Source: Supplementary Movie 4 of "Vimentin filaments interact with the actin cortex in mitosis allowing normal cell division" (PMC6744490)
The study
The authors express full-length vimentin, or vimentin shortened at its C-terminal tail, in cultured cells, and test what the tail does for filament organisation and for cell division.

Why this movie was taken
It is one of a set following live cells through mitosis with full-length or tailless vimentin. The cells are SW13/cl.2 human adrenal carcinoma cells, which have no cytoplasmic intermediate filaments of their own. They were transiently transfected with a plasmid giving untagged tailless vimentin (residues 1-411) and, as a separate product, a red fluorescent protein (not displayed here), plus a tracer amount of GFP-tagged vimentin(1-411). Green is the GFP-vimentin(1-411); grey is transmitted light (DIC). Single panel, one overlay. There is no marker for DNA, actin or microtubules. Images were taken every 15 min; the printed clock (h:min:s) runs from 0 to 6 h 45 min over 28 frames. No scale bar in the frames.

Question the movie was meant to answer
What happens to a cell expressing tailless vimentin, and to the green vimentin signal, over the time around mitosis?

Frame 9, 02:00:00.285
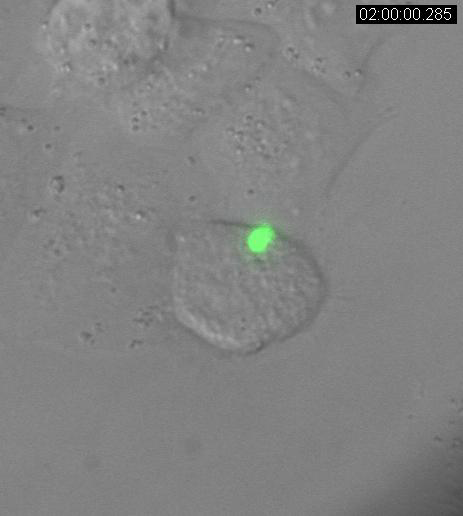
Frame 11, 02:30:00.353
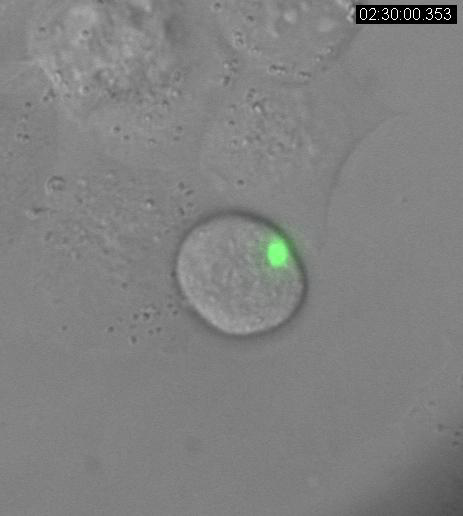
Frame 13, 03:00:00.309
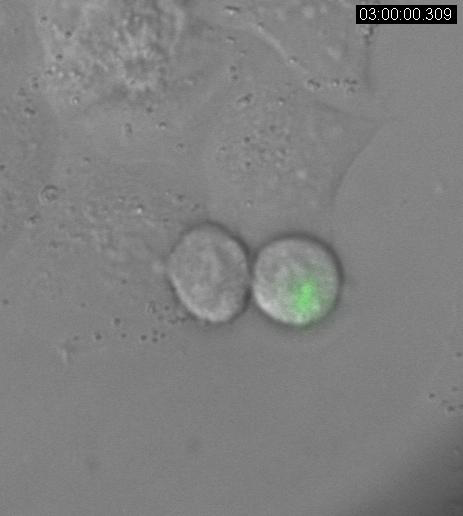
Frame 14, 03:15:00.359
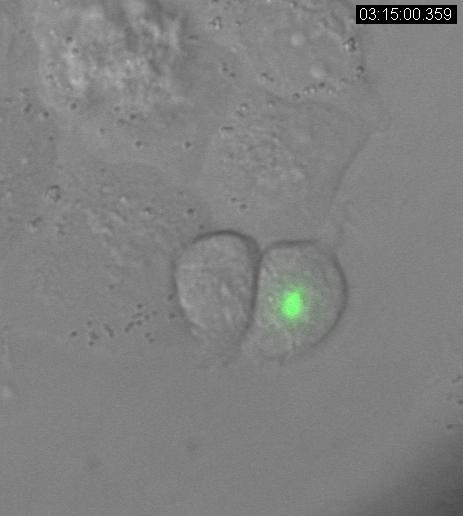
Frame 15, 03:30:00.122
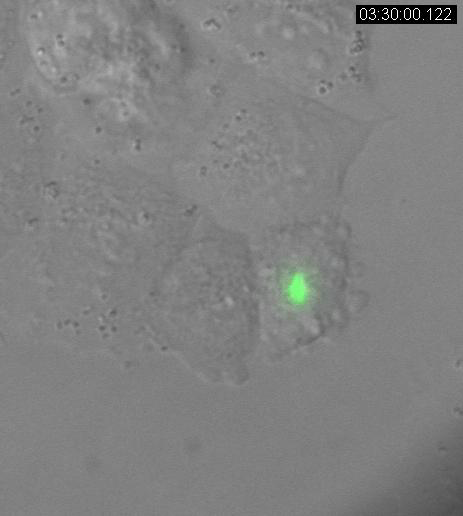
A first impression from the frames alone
The aggregate moves around the cortex to the future spindle pole before furrowing and enters one daughter whole. Seen: between 2:15 and 2:45 the mass goes from one flank of the sphere to the point where the later division axis meets the cortex. The furrow then forms far from it, and no GFP is visible in the sister afterward. Established: aggresomes gather at centrosomes and can pass to one daughter. Inference: tethering to a centrosome or spindle pole, or cortical flow, would bring the mass to the pole and keep it out of the furrow, which may be why this cell could cleave. Conversely, the bulky mass may have biased spindle orientation. In one division the alignment could be chance.

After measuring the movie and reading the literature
Vimentin clump lines up with the division axis
In one rounded dividing cell, a clump of shortened vimentin came to lie on the future division axis within half an hour and was visibly inherited by one daughter; three other cells showed looser alignment, without that movement, and what causes it was not tested.

The mechanism is untested: no centrosome, spindle or DNA is marked in this movie, and the movement was seen in only one of four completed divisions.

When a cell carries one large lump of protein into mitosis, the lump must end up to one side of the furrow or in its path. Here the lump is tailless vimentin. Measured against the cell outline and the later line between daughter centres, it lies 69° off the axis at 2:15, 35° at 2:30 and 5° at 2:45, at 0.57, 0.71 and 0.80 of the cell radius. The centroid is insensitive to threshold. At 3:00 the cell has cleaved and the mass is inside one daughter, already off the polar cortex. The sister shows no green, though the display is clipped. The mass dims at 2:45 and 3:00 and then recovers, so it may have left focus; the 5° is a projection.

Three other completed divisions, with less shortened vimentins, have offsets of 11°, 19° and 14° in the last frame before the furrow (Movie 11's owner corrected). So alignment within 19° holds in four of four. Movement does not repeat: in two, the mass was near the axis throughout rounding and its offset wandered, and in Movie 11 it lay beside the furrow one frame later. The authors chose these movies for asymmetric partition, so the apparent excess of alignment is only indicative. Dying cells gave no axis; the idea that polar position allows cleavage is untested, and the Movie 11 cell divided with its mass near the furrow.

The reading I favour, at about 45%, is an aggresome-like mass close to one spindle pole and inherited with it. The paper says 1-411 bundles stay adjacent to the spindle and 1-423 bundles may lie at one pole (Fig. 3a). Against it, interphase bundles are largely unconnected to microtubules and a bundle stays beside chromosomes in nocodazole. Crowding into the polar cap is the main rival; an inner actin ring beside the bundles (Fig. 6f) is another possible anchor. Whether mass or spindle moved cannot be decided at 15-minute sampling.

The source reports the asymmetric partition in this movie; its figure appears to skip the aligned frame, and I found no angle plot. Single inclusions at one spindle pole, inherited by one daughter, were shown in human cells in 2006 (PMC1750924). What remains new is small: one measured movement of a tailless-vimentin mass onto the axis.

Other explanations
1. Crowding: a bulky mass is displaced by plate and spindle into a polar cap, with no tether. About 30%. For: bundle stays beside chromosomes in nocodazole; leaves the polar cortex afterwards. Against: does not itself predict as little as 5° before a visible furrow.
2. Chance plus the authors' selection of one-daughter movies. About 15%. For: 4 cells, 15-min sampling, movement in 1 of 4. Against: 4 of 4 within 19°.
3. The mass biases spindle orientation, so the axis comes to it. About 7%. For: in Movies 8 and 13 the mass stays within 24° throughout rounding. Against: in the main cell the mass itself moves about 64° relative to the outline; shape and adhesion cues not measured.
4. Cortical flow or whole-cell rotation. About 3%. Texture not trackable at 15 min. The paper finds 1-411 does not follow cortical actin, although Fig. 6f shows it beside an inner f-actin ring, which is another possible anchor.
5. Image artefact as cause of the angle change: rejected (cell-relative, threshold-insensitive). Defocus remains likely for the dimming.
The reader's idea that polar position let this cell cleave is untested: dying cells gave no axis (0 of 2 catastrophe movies usable), and the Movie 11 cell divided with its mass beside the furrow.

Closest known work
Nearest: PMC1750924 (Polarised Asymmetric Inheritance of Accumulated Protein Damage, 2006; opened by passages). Same: single inclusions clearly at one spindle pole from metaphase to telophase in human cells, inherited by one daughter, division completed. Differs: polyglutamine aggresomes caged by vimentin, centrosomes marked, division normal. Left as new: in one live cell, a mass of tailless vimentin itself shifting from 69° to 5° of the later axis within 30 min.
PMC7658978 (Vimentin protects differentiating stem cells from stress, 2020; opened by passages). Same: collapsed juxtanuclear vimentin partitioned mostly to one daughter. Differs: full-length vimentin in stem cells; no axis angle in passages read. It cites Ogrodnik 2014 on vimentin and JUNQ inclusions, not opened.
PMC6744490 (source; opened by passages): asymmetric partition in this movie, pole location stated for 1-423.

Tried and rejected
Stage drift by phase correlation: regions disagreed because cells move; not used. Green view at gain 3: saturated by the grey overlay, uninformative. Automatic owner choice wrong for Movie 11; corrected by eye. Division axis in catastrophe Movies 3 and 9: none in sampled frames of the dying cells. DIC texture as rotation marker: not trackable at 15 min. Sister GFP: zero but display-clipped. Steady convergence on the axis in other movies: not found in Movies 8 and 13. Searches for filament mass-to-spindle angle: no closer paper.

